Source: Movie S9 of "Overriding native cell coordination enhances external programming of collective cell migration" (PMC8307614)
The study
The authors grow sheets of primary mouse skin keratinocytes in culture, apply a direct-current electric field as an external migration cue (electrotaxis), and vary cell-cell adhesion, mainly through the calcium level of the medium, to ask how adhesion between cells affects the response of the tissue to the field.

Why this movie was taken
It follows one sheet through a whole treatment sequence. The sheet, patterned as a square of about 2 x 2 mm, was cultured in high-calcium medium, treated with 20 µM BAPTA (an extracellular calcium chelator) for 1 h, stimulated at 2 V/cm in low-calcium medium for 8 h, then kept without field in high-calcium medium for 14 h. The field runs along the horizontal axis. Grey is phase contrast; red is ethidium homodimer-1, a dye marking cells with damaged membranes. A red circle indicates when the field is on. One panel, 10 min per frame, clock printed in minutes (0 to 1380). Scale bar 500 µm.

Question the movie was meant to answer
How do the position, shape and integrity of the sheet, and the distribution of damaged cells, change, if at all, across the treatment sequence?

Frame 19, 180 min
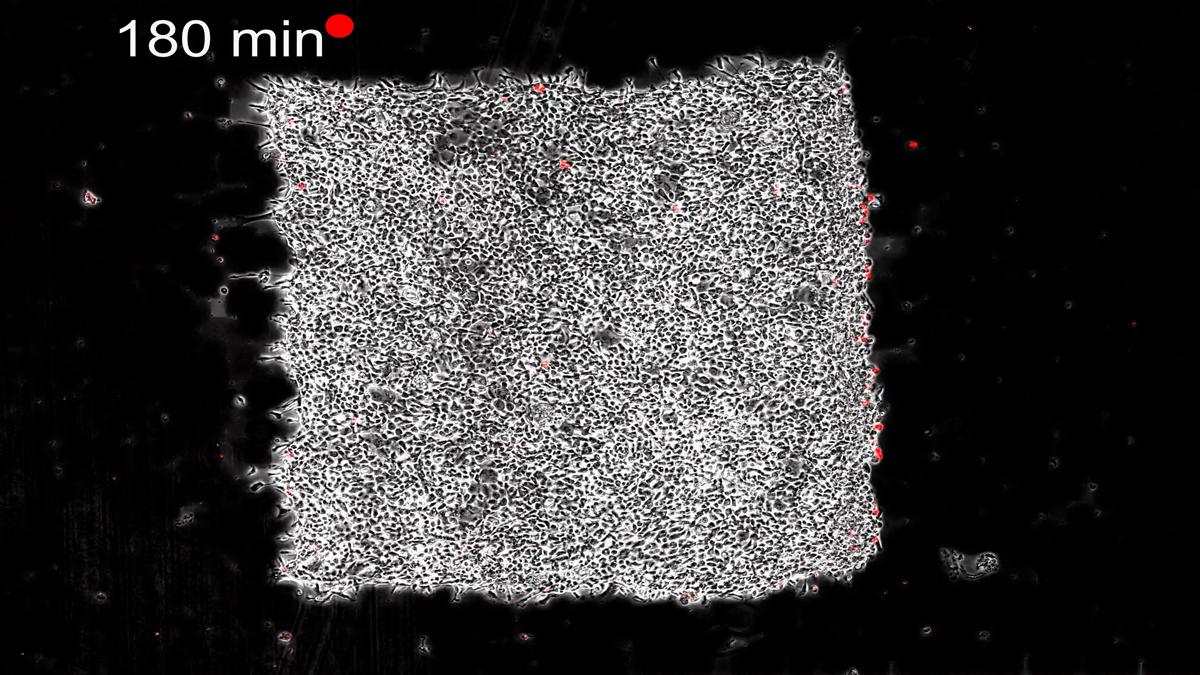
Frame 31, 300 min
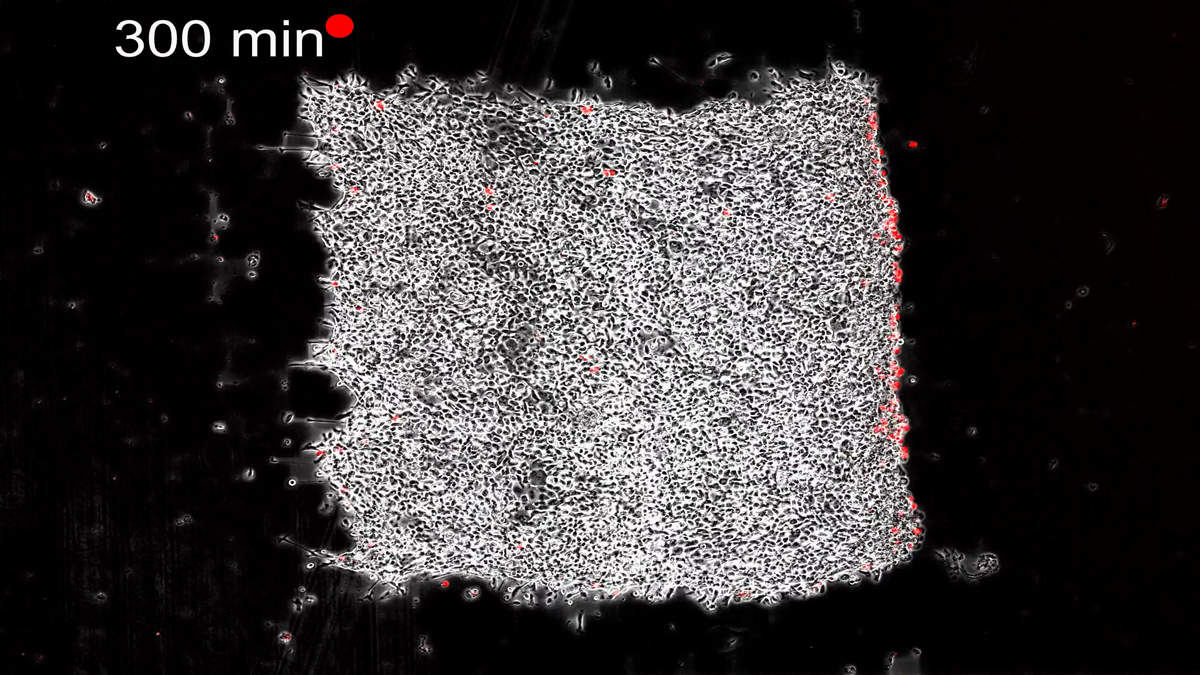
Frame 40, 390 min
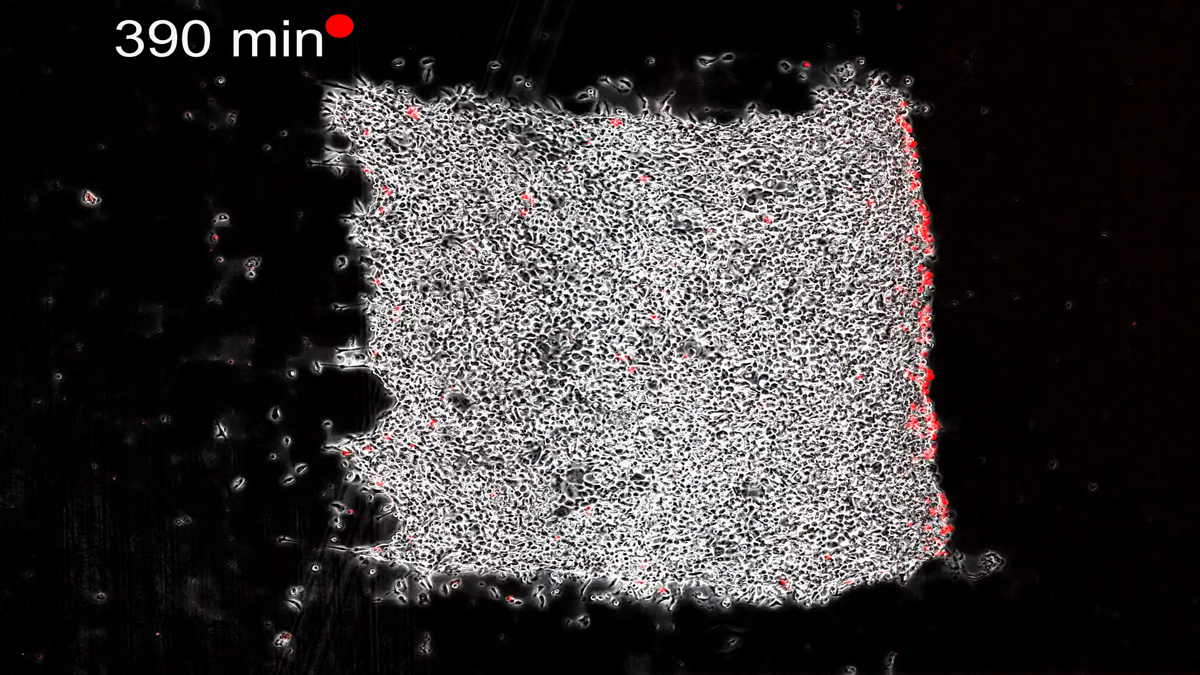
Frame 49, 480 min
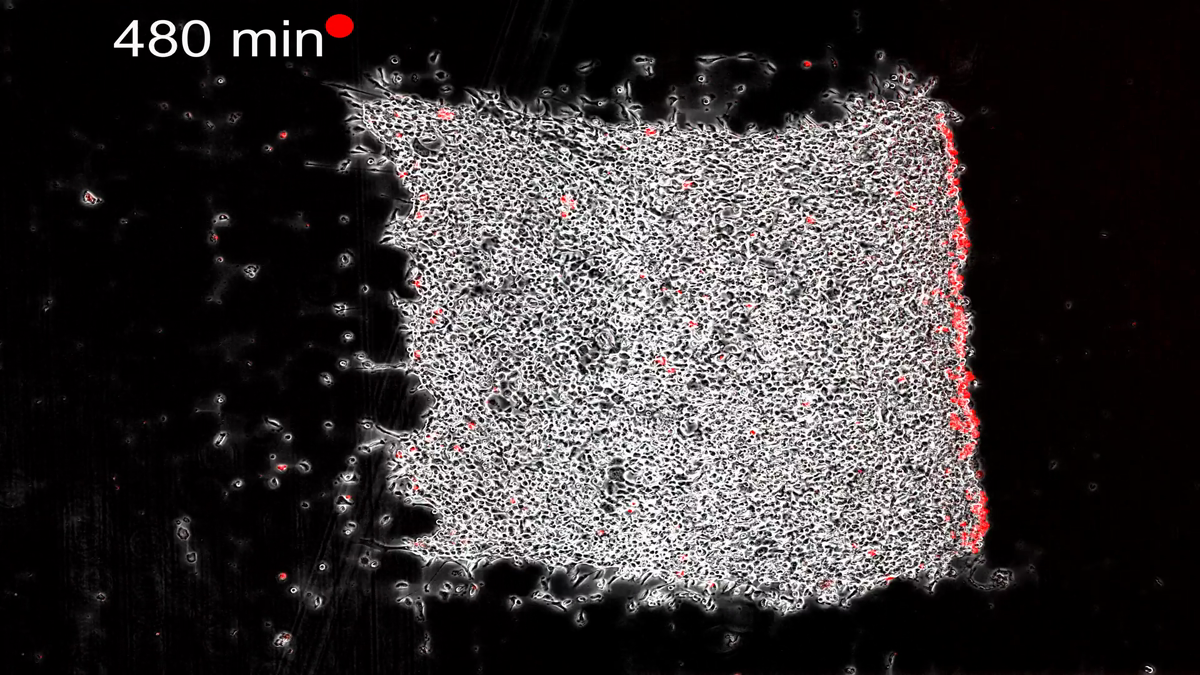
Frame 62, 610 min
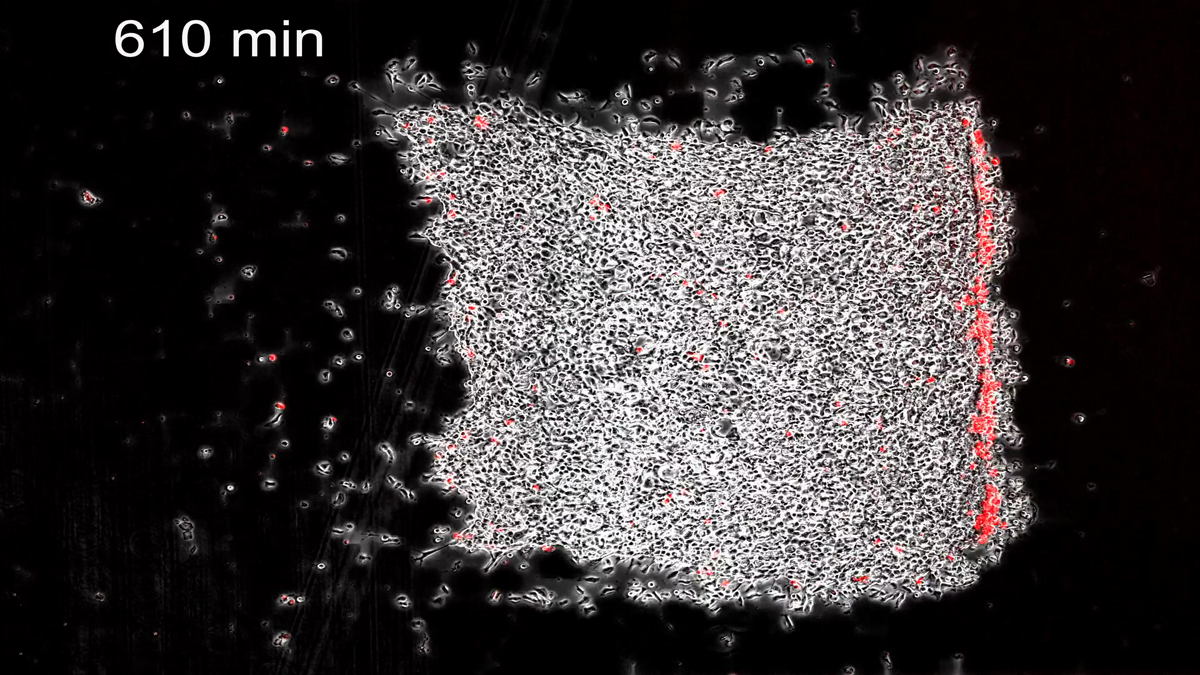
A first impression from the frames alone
Membrane damage is confined mainly to the leading margin and keeps growing after the tissue stops shortening. Seen: ethidium-positive cells appear along the leading margin from about 120-150 min, form a nearly continuous strip by about 390 min and still thicken to about 540 min. The interior and the opposite margin gain far fewer. The sheet shortens mostly before about 300-390 min, so damage and bulk compression separate in time. Established: the field and the chelator reach the whole sheet, so general toxicity does not easily give one-sided injury. Inference: edge cells that keep adhesion may be crushed locally by followers, may rupture under traction, or the membrane side facing the electrode may be especially sensitive in edge cells. Continued growth after shortening ends suggests a local, self-sustaining process, such as each dead layer becoming the wall for the next.

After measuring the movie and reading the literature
Front-edge cell damage grows until field stops
In one skin-cell sheet steered by an electric field, cells with leaky membranes build up mainly along the front edge, and this continues after the sheet has stopped being squeezed, but halts at about the time the field is switched off and calcium is restored.

What is missing comes first. No movie combines the damage dye with a field switched off at constant calcium, with a reversed field, or with any reading of pressure. The cause is therefore untested, and the timing comes from one sheet.

A sheet of mouse skin cells, loosened by a calcium chelator, was driven rightward by a field for 8 h. Cells with leaky membranes take up a red dye. The first reader saw them gather at the front and go on gathering after the sheet stopped shortening. Both are there. At the end of the field 16% of the front band is red, against 1% or less in the other bands. Shortening is over by 300-360 min, when one third to one half of the final red area exists.

A local test says more. At first, cells behind the front move faster than the front. This mismatch falls from 4.0 to 0.1 px per frame, yet red area grows by 850-1050 px per hour from 240 to 540 min, at unchanged brightness. All 10 bands of the front gained after 360 min. So closing speed does not set the rate here. Three results weigh against this reading: counted spots slow late, perhaps because nuclei merge; in Movie S3 mismatch persists while damage grows, so the separation is not repeated; and in S3, though not in S9, rows that retreated more were redder.

Growth breaks at 530-540 min at four thresholds, near field-off. Six of 10 bands then fell and four rose, with almost no net gain, while scattered cells elsewhere kept turning red. Death spreading without further drive, or delayed from early squeezing, should have run on. But calcium returned and flow stopped at about the same time. A wall of dead cells, pressed by driven followers, fits as well as a direct effect of the field on the margin. Unstained cells later lie ahead of the band.

Chelator toxicity is unlikely: it was washed out before the field, and S3, not described as chelator-treated, forms a one-sided strip. Detached cells do not help: about a fifth are red throughout.

The source paper names the band in this movie, shows similar damage in Fig. 3 and plots it for five sheets over 2 h; Figs. 5 and 6 carry no damage dye. The observation is thus largely reported. What is left is the 8-h timing, a modest addition from one sheet. Switching field and calcium separately would settle the main doubt.

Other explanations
1. Followers crushing the front by closing speed. For: mismatch 4 px/frame at onset; S3 edge retreats while the interior advances throughout; in S3 rows retreating more by the end were redder (rho -0.45, p 0.04, 21 rows). Against: in S9 growth is highest at near-zero mismatch; early retreat does not predict damage (S9 p 0.49; S3 p 0.29). As early trigger about 45%; as late driver about 15%.
2. Static push on a dead plug, each dead layer a wall for driven followers. Fits inward thickening, equal speeds and the stop; pressure is invisible. About 35%.
3. Direct sensitivity of the cathode-facing membrane at a sheet margin. Fits side and stop. Detached cells do not settle it: 9 of 43 small objects behind the sheet were red, 2 of 8 early, 8 of 39 at frame 55, debris included, a roughly constant fifth. About 30%.
4. Self-sustaining spread needing no further drive. Against: the break at 530-540 min; early damage does not predict later gain (rho -0.33, p 0.09, 28 rows). About 7%.
5. Delayed death from early squeezing. Against: should run past 540 min. About 10%.
6. General toxicity. Against: one-sided; BAPTA washed out before the field; S3 is not described as BAPTA-treated. Under 5% as main cause; low calcium as a permissive factor is untested.
7. Artefact. Four thresholds agree, brightness constant, dye active. Dead cells are carried forward with the margin, so packing may add. Under 10%.
Rivals 1-3 may combine; these percentages are not exclusive.

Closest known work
PMC8307614 (source, opened): nearest. It reports the red band in this movie and quantifies one-sided damage over 2 h in 0.3 mM calcium (n = 5). Left as new: the 8-h time course, continued growth at near-equal speeds, and the break near the field/medium switch, in 1 sheet.
PMC8962779 (opened, passages): MDCK sheets during and after a field; edge recoil after field-off; no sign of cell death against controls. Differs: no edge damage.
PMC10925272 (opened, passages): model of region-dependent speeds in MDCK electrotaxis; no damage in the passages found.
PMC10365154 (not opened, abstract only): leader-cell polarity in HaCaT sheets under a field.
Seven searches gave no other report of death at the front of a field-driven sheet; they cover open titles and abstracts only.

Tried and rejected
Strip thickness from a margin-anchored window after 600 min: invalid, because unstained cells come to lie ahead of the strip; replaced by a fixed box. Spot counts: slow after 360 min, probably merging; reported, not used for rates. Integer-pixel flow replaced by sub-pixel flow. Row tests in S9: 1 of 11 reached p < 0.05 (advance 60-180 min against damage at 540 min, rho 0.50, p 0.007); in S3 1 of 3 (rho -0.45, p 0.04); uncorrected, opposite in sign. Detached cells as proof that field exposure alone is harmless: dropped, a fifth are red. Object ahead of the sheet: not clearly live, dropped. S4 clusters, four frames in phase: no damage dye, so survival not shown. An identifier in my earlier draft, PMC5985485, came from no search and is withdrawn, with the remark attached to it.

